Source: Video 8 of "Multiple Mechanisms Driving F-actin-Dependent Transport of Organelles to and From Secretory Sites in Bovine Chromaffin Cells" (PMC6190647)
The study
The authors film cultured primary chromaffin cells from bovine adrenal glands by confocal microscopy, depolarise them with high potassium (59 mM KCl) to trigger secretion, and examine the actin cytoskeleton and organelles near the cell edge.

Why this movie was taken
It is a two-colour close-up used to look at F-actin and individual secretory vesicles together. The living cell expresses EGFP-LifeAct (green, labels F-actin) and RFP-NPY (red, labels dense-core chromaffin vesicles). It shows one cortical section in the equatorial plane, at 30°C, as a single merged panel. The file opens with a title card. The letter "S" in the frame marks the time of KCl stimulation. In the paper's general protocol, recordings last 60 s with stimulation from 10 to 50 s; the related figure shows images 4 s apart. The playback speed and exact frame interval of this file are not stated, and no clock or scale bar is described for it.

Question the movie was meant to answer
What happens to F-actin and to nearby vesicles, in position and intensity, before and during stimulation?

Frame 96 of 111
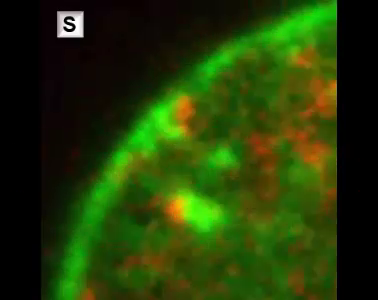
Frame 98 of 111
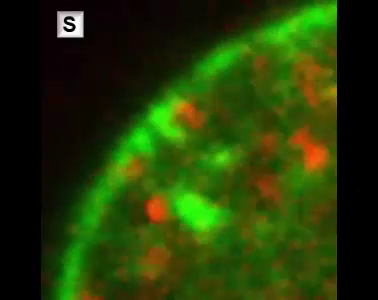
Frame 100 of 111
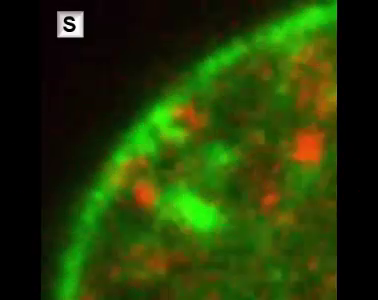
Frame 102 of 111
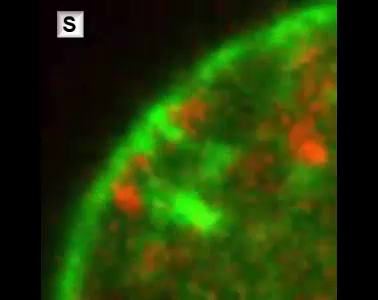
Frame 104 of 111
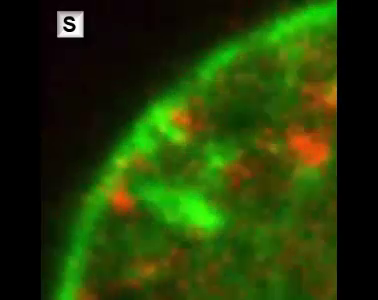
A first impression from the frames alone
The vesicle makes its longest steps after leaving its dense actin tail, and turns twice. Seen: the cargo separates from the dense LifeAct mass at 98. That mass then stays almost in place while the cargo crosses to the cortex at an angle to the tail's long axis. A dimmer front follows until 100, and a gap opens by 102. Known: in a classic comet the growing filament ends stay at the cargo surface. Inference: actin may only launch the cargo, by a push or by recoil of a compressed network, after which myosin V, myosin II tension, a microtubule motor or capture by the cortex completes the trip. Sparse actin below detection could still push. This differs from the title card's simple propulsion claim. If the two channels were recorded one after the other, part of the apparent gap could be a timing offset.

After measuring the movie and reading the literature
Vesicle speeds up leaving its dense actin clump
In one filmed event, a secretory vesicle moves faster and turns as it leaves a bright actin clump, and a dimmer actin trail then fills in close behind it, so the movie cannot say whether actin is still pushing or merely follows.

What cannot be settled comes first. This is one event in one cell, with the colours recorded sequentially and no drug treatment reported on comets. The force on the vesicle is untested.

The motion holds. Each image is shown twice, so frames 98-102 are three images. The vesicle steps 7, 8 and 14 px while overlapping the bright LifeAct mass, then 20, 20 and 18 px, then 7 px at the cortex. The order survives every tracking setting, and the 53-degree jink and its reversal far exceed the error. The first long step is the separation itself; the vesicle then holds its pace and does not speed up further. Scale and time read from the figure give about 0.15 um/s in this phase and 0.10 um/s overall, the published speed.

The claimed open gap does not hold, but neither does a simple continuous comet. The clipped dense mass barely advances. At frame 98 nothing beyond optical blur lies between it and the vesicle. From 100 a dim LifeAct zone, far wider than blur and mainly on the side facing the vesicle, extends to within 0-9 px of its rear at moderate thresholds. However, actin at each place the vesicle passed comes late. Before separation it is already half to three quarters of its peak when the vesicle is there. At the sites of 98, 100 and 102 it is 20% or less, and it rises for two to four images more. A channel offset can explain part of this, not all.

Two readings remain. Beads escaping dense actin show a velocity spike and a thin tail and sharp turns; a vesicle doing the same is the better supported, at about one half. Transport by a motor or tether with actin filling the wake is the main rival, at about 0.3. In Movie 9, the only other comet filmed, the vesicle also makes its largest steps on leaving a stationary actin spot, so 2 of 2 examined (of 11 reported) share that. There LifeAct at the vesicle is at background and it swings back: no trail, no delivery.

The paper already plots the path. Fig 8C shows the co-localised stretch, the longer red legs and both turns. The text does not discuss the change of pace, Fig 9B draws a vesicle joined to its tail, and the Fig 8A stills appear to skip frames 98 and 102. What is left as new is the late filling of the wake, n = 1. Interest is modest until simultaneous fast volume imaging shows whether actin at the vesicle's rear precedes or follows its motion.

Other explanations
1. Motor or tether transport with actin filling the wake (about 0.3; myosin V, microtubule motor, cortical capture). For: actin thickens after passage; long steps after dense contact ends; stop at the cortex; Movie 9; myosin V transport of granules is cited in the source. Against: no motor or microtubule marker and no drug reported on comets; the dim front stays within 0-9 px of the vesicle at moderate thresholds.
2. Launch or recoil only (about 0.1). For: the jump coincides with separation, and in Movie 9 the vesicle jumps and returns. Against: viscous drag excludes coasting (established knowledge); steps of 18-20 px persist over three images, where simple recoil should decay.
3. Different object at 98, z movement, or file artefact (about 0.1). Integrated red falls 95k to 74k at 96-98, compatible with focus loss or shedding from a group; one plane at about 2.2 s cannot exclude identity exchange. Clipping, duplicated images and a codec-like dark ring at 98 are present but would not make 20 px steps.

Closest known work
PMC6190647 (source, opened): same event, path plotted in Fig 8C; reads it as simple propulsion, no speed-versus-actin analysis.
PMC3486854 (opened, passages; nearest outside paper): beads temporarily trapped in their actin gel move in pulses and often turn sharply on escape. Same: slow while embedded, turn on escape. Differs: beads and simulation, far slower timescale.
PMC2738636 (opened, passages): velocity spike at symmetry breaking, bead leaves a dense shell and a low-density irregular tail. Differs: 5 um beads in vitro.
PMC5748413 (opened by keyword): matched passages do not describe comets.
PMC3891563, PMC3281059, PMC4760305 (search abstracts only): tethered-filament propulsion; filament attachment; myosin Va/MyRIP on Weibel-Palade bodies.
Left as new: only the timing of actin in the wake of one living secretory vesicle, n = 1.

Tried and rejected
Drift, duplicate frames, saturation and threshold dependence were checked. A single gap figure was rejected: it depends on threshold. My first reading that a dim front is already present at 98 was withdrawn after the blur control, and my view that the front simply keeps pace was weakened by the site-by-site time course (both). Positive control: the same green measure falls to background at the detached vesicle in Movie 9. Total green gain was not used as proof because of clipping. Movie 9 after frame 280 was discarded (track jumps of 23-27 px). Searches gave no closer granule-comet paper.

